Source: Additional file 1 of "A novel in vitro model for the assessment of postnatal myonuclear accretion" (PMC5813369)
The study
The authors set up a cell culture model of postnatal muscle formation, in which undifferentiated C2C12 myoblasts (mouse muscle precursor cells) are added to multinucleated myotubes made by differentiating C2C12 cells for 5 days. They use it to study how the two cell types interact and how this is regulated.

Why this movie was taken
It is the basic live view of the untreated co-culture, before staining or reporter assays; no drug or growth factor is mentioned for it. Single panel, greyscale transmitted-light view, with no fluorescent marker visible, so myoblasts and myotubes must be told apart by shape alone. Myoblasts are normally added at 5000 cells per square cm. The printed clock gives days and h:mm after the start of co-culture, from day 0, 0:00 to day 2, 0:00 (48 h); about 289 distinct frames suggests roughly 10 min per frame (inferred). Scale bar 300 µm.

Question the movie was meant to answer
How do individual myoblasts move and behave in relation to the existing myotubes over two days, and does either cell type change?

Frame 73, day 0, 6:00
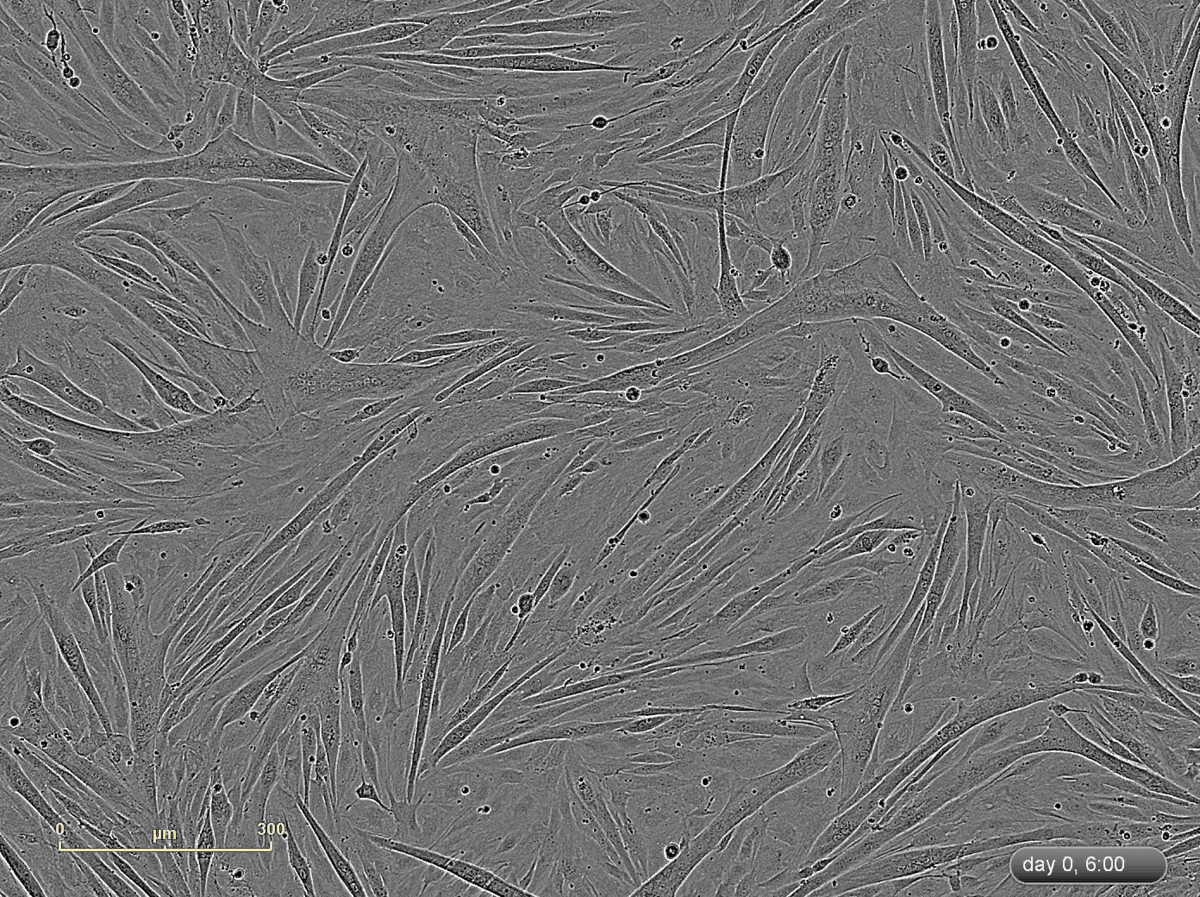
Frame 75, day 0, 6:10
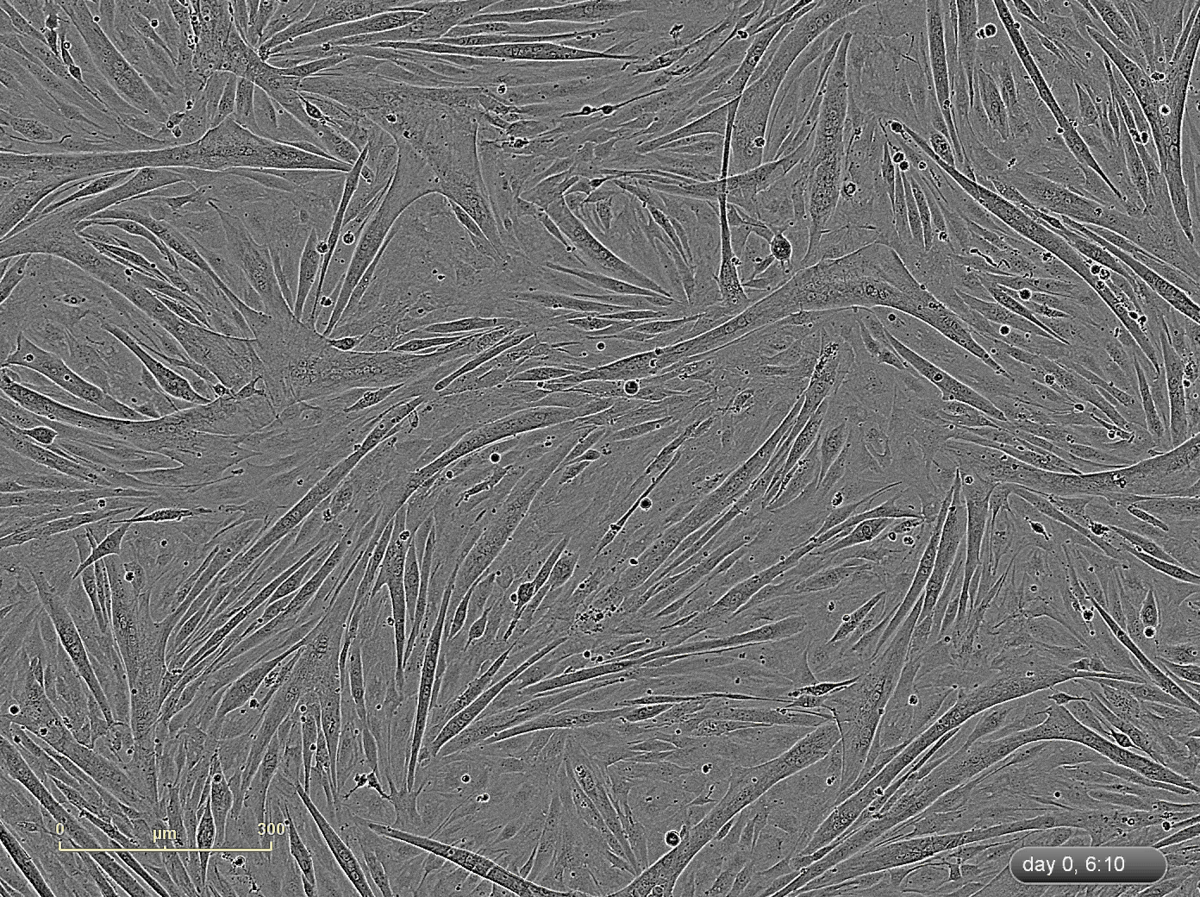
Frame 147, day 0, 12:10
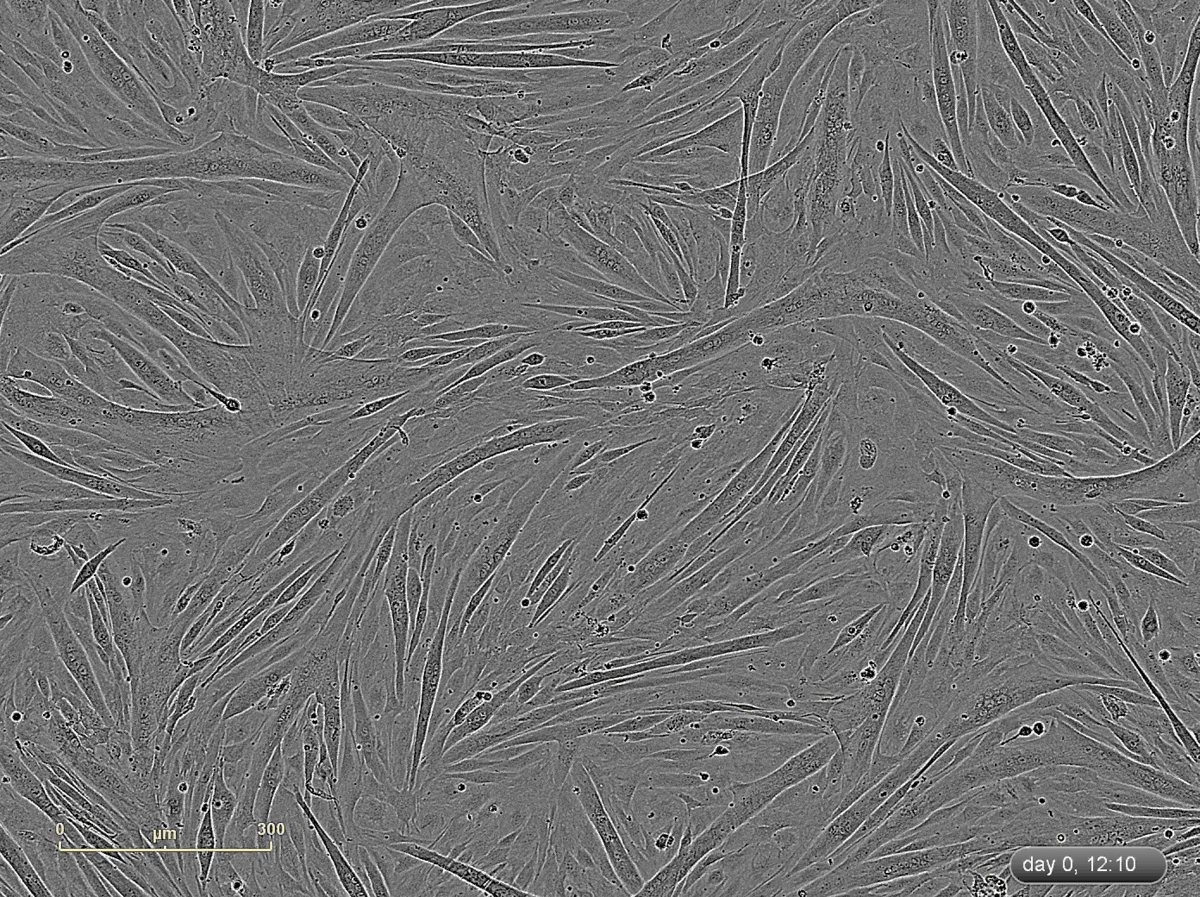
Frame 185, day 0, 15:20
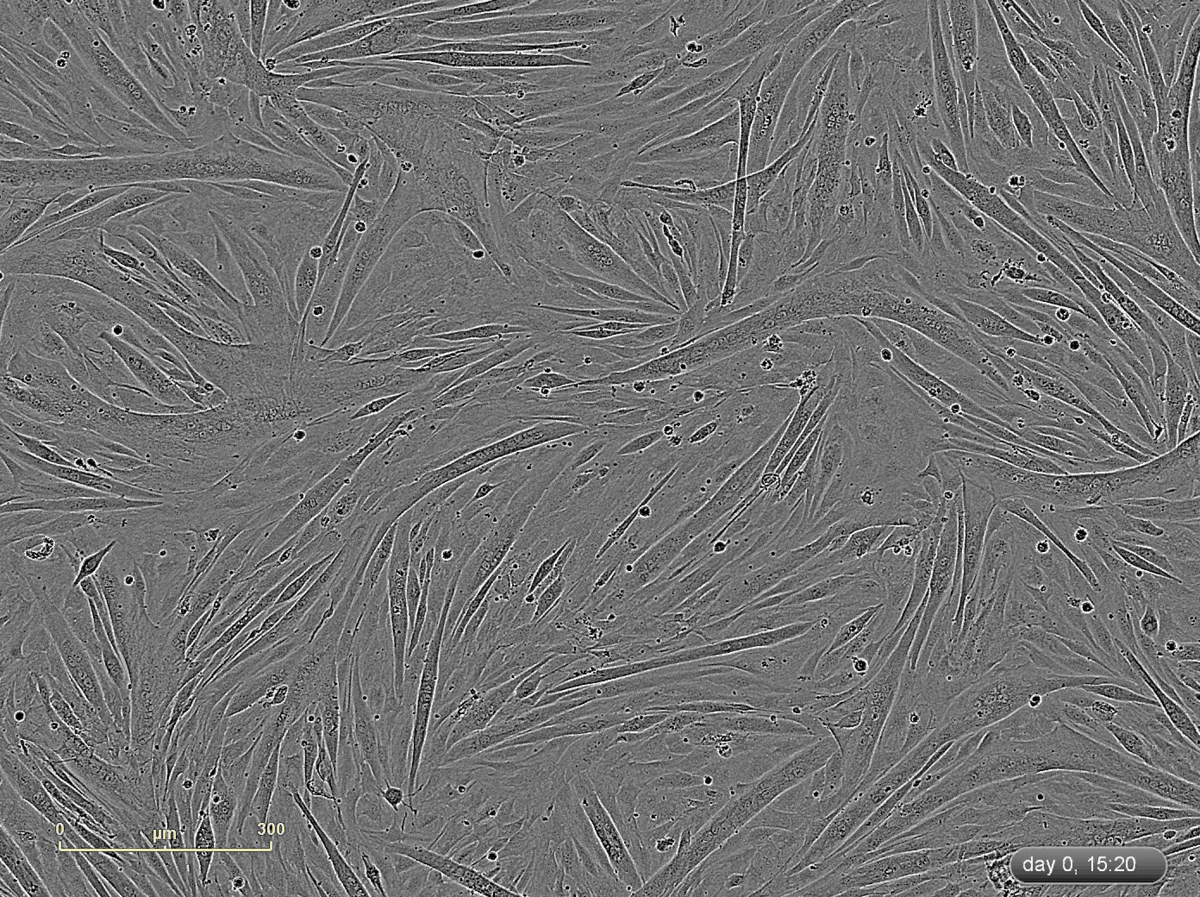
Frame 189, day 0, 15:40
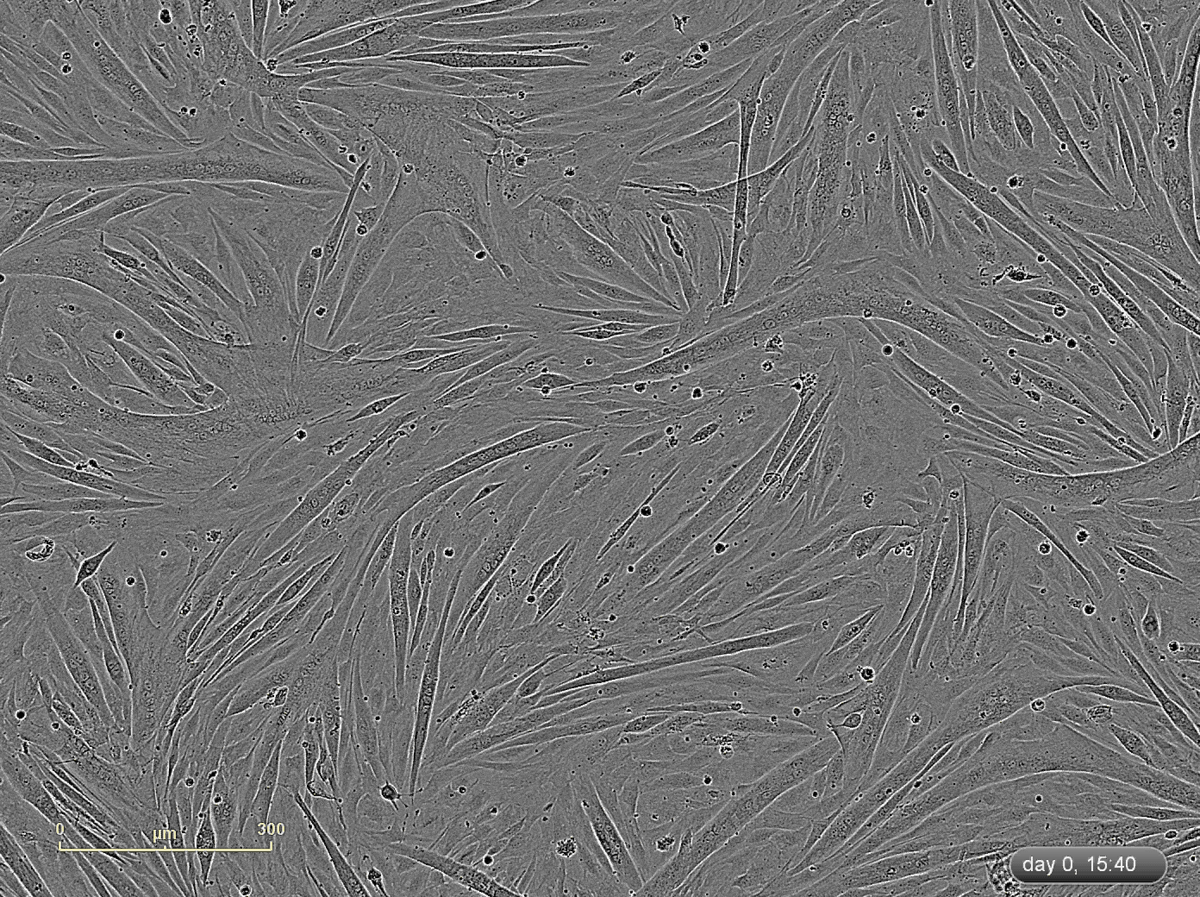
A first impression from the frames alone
One strongly front-loaded wave of division after seeding, then near-silence. Seen in frames: clear cleavages begin about 1:40 after seeding, roughly 80–90 occur before 15:00 on day 0, and only about a dozen follow in the remaining 33 h. Known: differentiating myoblasts leave the cell cycle. Inference: most added cells may complete about one cycle and then stop together. The signal could come from conditioned low-serum medium, myotube contact or crowding, and it would set a narrow window for fusion competence. The early onset also suggests that many cells arrived late in the cycle. Exhausted medium or loss of dividing cells by death could give the same curve.

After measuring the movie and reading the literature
Cell divisions stop 15 hours after seeding
In one filmed field where muscle precursor cells were dropped onto muscle fibres in a dish, 100 of 119 clear cell divisions over two days fell in the first 15 hours and only 19 in the remaining 33; why they stopped, and how many dividing cells were newly added ones, was not tested.

When undifferentiated C2C12 myoblasts are seeded onto five-day myotubes, this film shows divisions through the first 15 hours and then few. What was not tested comes first: there is no label for added cells, no culture without myotubes, no second movie, and daughters were not followed. The timing is seen; the cause is not.

After registration, two detectors proposed mitoses, and strips were scored in shuffled order without times. Of 119 clear divisions in one field, 100 fall before 15 h, 7 at 15-24 h and 12 in the last day. The best break is at 15.0 h, from 6.67 to 0.58 per hour, and fits better than a smooth decline. The early phase is broad, with most divisions at 6-9 h, and ends abruptly: 14 divisions at 12-15 h, one at 15-18 h. The late level is low but not silent.

This is not a detection effect. The second detector recovers 12 of 13 late divisions, and sharpness and movement are steady across 15 h.

About 140-153 cells land by frame 5, so there is 0.7 division per landed cell if all dividers were added ones. That would suit a cycling population finishing one cycle after losing serum: stocks grow in 9% and differentiate in 0.5%. But the 18 h cycle used is assumed, and the medium of this film is not stated.

The evidence on who divides is mixed. Divisions at 1-4 h track back to a landed cell in 53% of 15 cases against 17% for controls, but over all windows only about 25 of 78 do (control about 12%), and at 9-12 h a looser limit shows no difference (30% vs 25%). By eye, 10 of 19 usable strips reach a landing cell and 9 do not. Tracks are lost with time, yet resident cells may well contribute. I therefore give the added-cell reading about 55%. Twenty early-late pairs lie close together, so second divisions are neither shown nor excluded. Cell death is visible and round bodies increase, but the fall is too abrupt for death alone.

The source paper uses the film for fusion and, in the passages and figures read, does not time division; Figure S1 could not be opened. The nearest known work shows myogenin-positive primary myoblasts dividing at most once, and C2C12 cell-cycle genes falling by day 1 of low serum. What is left as new is a time course for this co-culture: useful to its users, not surprising biology.

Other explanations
1. Resident unfused cells, stimulated by fresh medium or carried-over serum, make much or most of the wave: about 30%. For: 9 of 19 strips viewed and about 53 of 78 automatic tracks do not reach a landed cell. Against: clear landed-cell excess at 1-4 h; track loss is expected with time.
2. Myotube contact or secreted factor causes the stop: about 10%; untestable without a myotube-free culture. It could act together with serum loss.
3. Death removes dividing cells: under 5% as main cause. Dying cells are plainly seen, and round bodies rise from about 15-35 to 40-49 per frame near 20-24 h (threshold 2), so some loss is real. But divisions go from 14 (12-15 h) to 1 (15-18 h), too abrupt for that. Deaths were not counted one by one.
4. Exhausted medium, cold or light damage: under 5%; 30-min image correlation stays 0.80-0.82 from 8 h on. Medium was not measured.
5. Missed late events or image artefact: about 1% (recall 12 of 13 late; even frames as contrasty as odd).
Probabilities 2 and the best explanation overlap slightly, since both concern the stop.

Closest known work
Nearest: PMC7890983 (opened by passage). Live imaging of primary mouse myoblasts for 48 h; up to 35% of myogenin-positive cells divide, none more than once; myogenin-negative cells average 1.5 divisions. Same: limited last divisions before withdrawal. Differs: primary cells, no myotubes, no population stop in the passages read.
PMC10213241 (opened by passage): C2C12 in reduced serum; cell-cycle genes markedly reduced by day 1, almost absent by day 3. Same line and direction; bulk data, no division times.
PMC10912675 (opened by passage): ERK-inhibited primary myoblasts move from proliferating to post-mitotic, score rising at 7.5-14.5 h. Similar time scale, different trigger.
PMC4614745 (opened by passage): C2C12 cell-cycle exit; no division timing in the passages read.
PMC3157006 (abstract only): time-lapse of satellite-cell division on myofibres.
From memory, unchecked: restriction-point time-lapse work.
Left as new: only the division time course in this co-culture, with its break near 15 h. Searches; they cover titles and abstracts only.

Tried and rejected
A strict round-body detector found too few cells and was replaced. Detector A alone could miss events among debris, so B was added; it contributed 30 divisions, five of the six after 15 h at times already thin and one (16.92 h) inside A's gap of 15-19.8 h. Back-tracking is too lossy beyond 4 h to assign lineage. Twenty early-late pairs lie within 60 px; the field is too crowded to call these second divisions or to exclude them, so 'once per cell' is untested. A freeze of movement or loss of focus at 15 h was looked for and not found.

